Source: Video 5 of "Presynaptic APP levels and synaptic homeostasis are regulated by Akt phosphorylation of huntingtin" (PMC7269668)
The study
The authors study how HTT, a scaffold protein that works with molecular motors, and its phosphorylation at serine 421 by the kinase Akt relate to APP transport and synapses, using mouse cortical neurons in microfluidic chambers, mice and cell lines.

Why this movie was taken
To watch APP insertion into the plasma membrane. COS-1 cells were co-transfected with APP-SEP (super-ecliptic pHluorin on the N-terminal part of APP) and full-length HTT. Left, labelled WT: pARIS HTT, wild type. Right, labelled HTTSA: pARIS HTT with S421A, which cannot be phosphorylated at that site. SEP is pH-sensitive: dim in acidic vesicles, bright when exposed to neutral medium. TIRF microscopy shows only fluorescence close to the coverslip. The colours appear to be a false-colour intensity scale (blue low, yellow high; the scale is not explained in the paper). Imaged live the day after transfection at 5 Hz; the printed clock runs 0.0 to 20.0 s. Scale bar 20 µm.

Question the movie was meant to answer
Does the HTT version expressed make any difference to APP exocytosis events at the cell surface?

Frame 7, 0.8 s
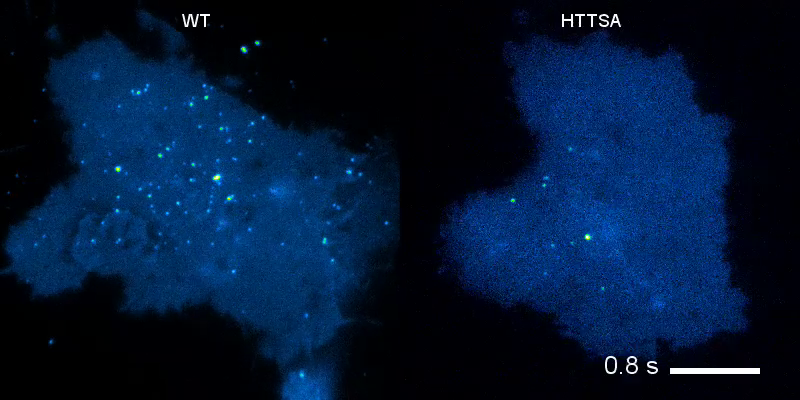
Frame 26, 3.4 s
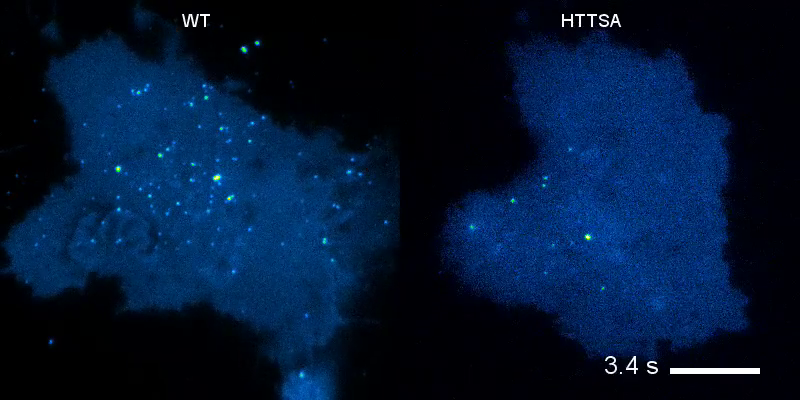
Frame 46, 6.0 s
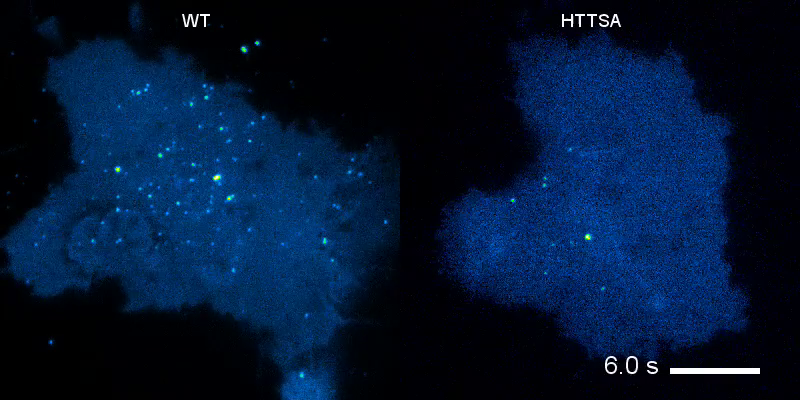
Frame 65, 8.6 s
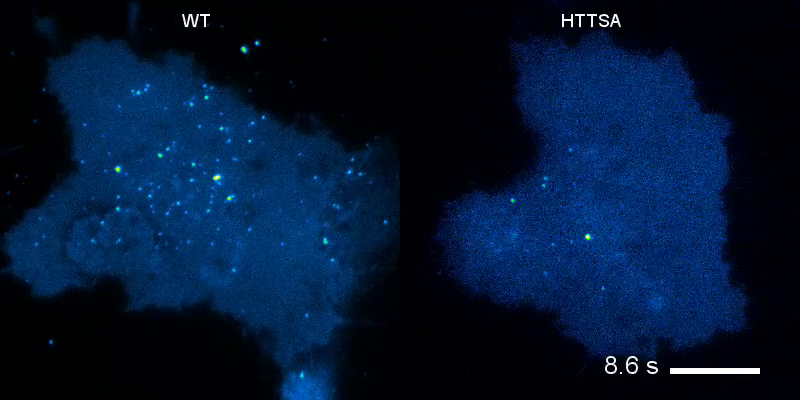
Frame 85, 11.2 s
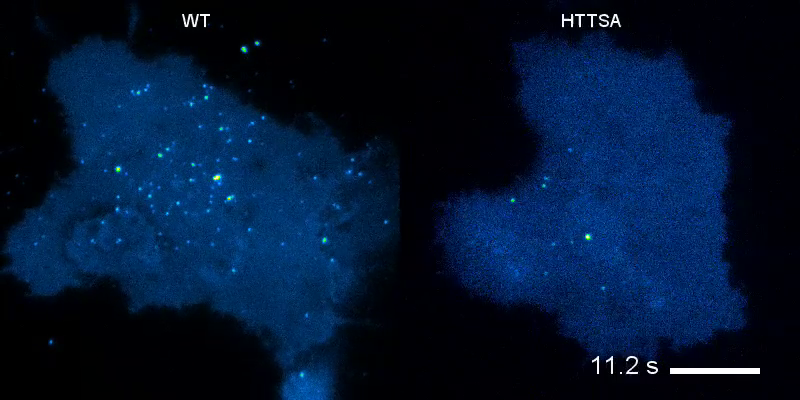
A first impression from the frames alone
Some flashes vanish too fast for simple membrane insertion: possible release of shed, soluble APP ectodomain. Frames (notes 2 and 5): several WT flashes rise and are lost within about 0.2-0.4 s, leaving little lasting haze, whereas the HTTSA deliveries at 9.6, 12.6 and 14.4 s leave a membrane haze for a second or more. Established: SEP sits on the N-terminal ectodomain of APP, and secretases can cut this part off, in some cases inside the secretory pathway. Inference: the assay may mix two events. One inserts full-length APP, which spreads in the membrane. The other secretes already cleaved APP-SEP, which escapes into the medium. An HTT effect on cleavage could then look like an effect on exocytosis. Small carriers sinking below the noise are the simpler alternative.

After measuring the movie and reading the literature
Fast fading APP flashes mostly spread, not escape
In one cell carrying a light-up tag on the Alzheimer's-related protein APP, 9 of 17 surface flashes, including two of the three said to vanish, keep measurable light that spreads thinly around the site as expected for membrane insertion; seven others are too dim to judge and one fades without explanation.

APP is anchored in the membrane, but secretases can cut off the ectodomain that carries the pH-sensitive tag. The first reader saw flashes in the wild-type-HTT cell vanish within 0.2-0.4 s and proposed release of already cut APP. No cleavage block or second tag is available here, so cleavage itself is untested. What can be measured is fate: inserted protein spreads but keeps its light, whereas soluble protein takes it away.

All three named flashes are real, and all three peaks collapse fast. But two of the three do not lose their light: within 5.3 µm the 2.4 s and 11.0 s events keep 102% and 104% of early signal 0.4-0.8 s later (z 6.3 and 3.9), while the spots widen. In a blind list from this cell, 9 of 17 flashes have late signal above three null SDs by two measures. Seven are too dim to judge. An earlier ratio-only count of 14 of 17 was too generous and is withdrawn.

Controls bound this. Injected vanishing and membrane events separate at 2500 units, nearly so at 1600, and poorly at 700. Soluble protein in the gap under the cell, diffusing at 10-50 µm²/s, should leave 22-69% of the disc signal (calculation), below what the two named flashes keep.

The 1.8 s flash is the exception: compact for two frames, then gone. Insertion lost in noise gives so low a ratio in 0.3-6.5% of injections, with 17 flashes examined, but its core drop is about 3 SD below expectation. A non-delivering carrier is equally plausible; soluble release is less so, because it should clear within a frame (inference).

Evidence against the simple reading: some bright events lose 11-26% within 0.8 s, the 2.4 s disc signal declines later, and the apparent diffusion, about 3 µm²/s, is fast for a transmembrane protein. It is not a measured constant.

The HTTSA events look longer because, in this one cell and on an uncalibrated display, they are larger and hold a central spot. Nothing follows about HTT.

The paper calls such flashes exocytosis and plots only rates. Fig. 5A shows one spot becoming a haze over about a second, unmeasured; the response image and supplements add no fate analysis. Spreading and persistent release are already described for SEP-tagged receptors (PMC4217495). The finding is therefore ordinary, apart from one unexplained flash of 17. A pH-independent cytoplasmic tag would resolve it.

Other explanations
1. Release of already shed, soluble APP-SEP. For: the 1.8 s flash loses its signal. Against: it stays about 1 µm wide for two frames, whereas free soluble protein should clear within a frame (inference; a narrow pore could slow it). About 10% for that flash, about 5% for the 2.4 and 11.0 s flashes. Untestable in the 7 dim flashes.
2. Non-delivering carrier (visit by an incompletely acid carrier, or pore closure with reacidification). For: the 1.8 s spot stays compact and then drops to zero. Against: reacidification in 0.2 s would be fast; no pH-independent tag. About 45% for that flash.
3. Ordinary insertion lost in noise. For: at 1600 units, spreading gives a ratio of 0.16 or less in 0.3% (D=2), 2.2% (D=3) or 6.5% (D=4.5) of injections, and 17 flashes were examined. Against: the core drop (63 against 649 expected, SD about 196 at D=3) is about 3 SD. About 40% for that flash.
4. Duplicate-frame, focus or bleaching artefact. Rejected: local spots with abrupt onsets in unique frames.

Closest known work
Nearest: PMC4217495 (opened by passages). SEP-tagged receptors in TIRF: rapid rise, about 2 s exponential decay as receptors diffuse, small sustained rise in surrounding membrane; also persistent events with pore closure. Same: transient spreading and slow-release kinds. Differs: TfR, B2AR, GluR1; neurons and HEK293. Left as new: only that the same test applies to APP-SEP in COS-1 cells, which is a minor extension.
PMC5525284 (opened by passages): fusion model estimating diffusion and release rate for TfR-pHluorin and Langerin. Same: spread plus slow release. Differs: cargo and cell.
PMC6605799 (opened by passages): soluble cargo is released and diffuses out, transmembrane cargo diffuses in the membrane. Same: the distinction at issue. Differs: other cargos, antibody capture.
PMC1208872 (not opened; abstract opening only): alpha-secretase cleaves APP at the cell surface.
No paper found on soluble against anchored APP-SEP at single events; the search covers titles and abstracts only.

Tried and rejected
Judging by peak or core brightness alone: confuses spreading with loss. Counting conservation by ratio alone (14 of 17): withdrawn, since dim events pass or fail by noise; disc ratios of the dim events are meaningless (for example 13.05 and -0.31). Late free-width fits: unstable, width pinned at 4.4 µm. Matched filter assumes D; repeated at 1, 2, 3 and 4.5 µm²/s: 10, 10, 9, 9 of 17 above z 3, and the 2.4 and 11.0 s ratios vary from 0.64 to 1.57 and 0.74 to 1.89, so the disc sum is the main evidence. WT against HTTSA speed as a genotype effect: rejected, one cell each; the late phase of one HTTSA event spreads equally fast (D 3.8). Sites (119,167) and (120,167) gave no wide signal and were not used.

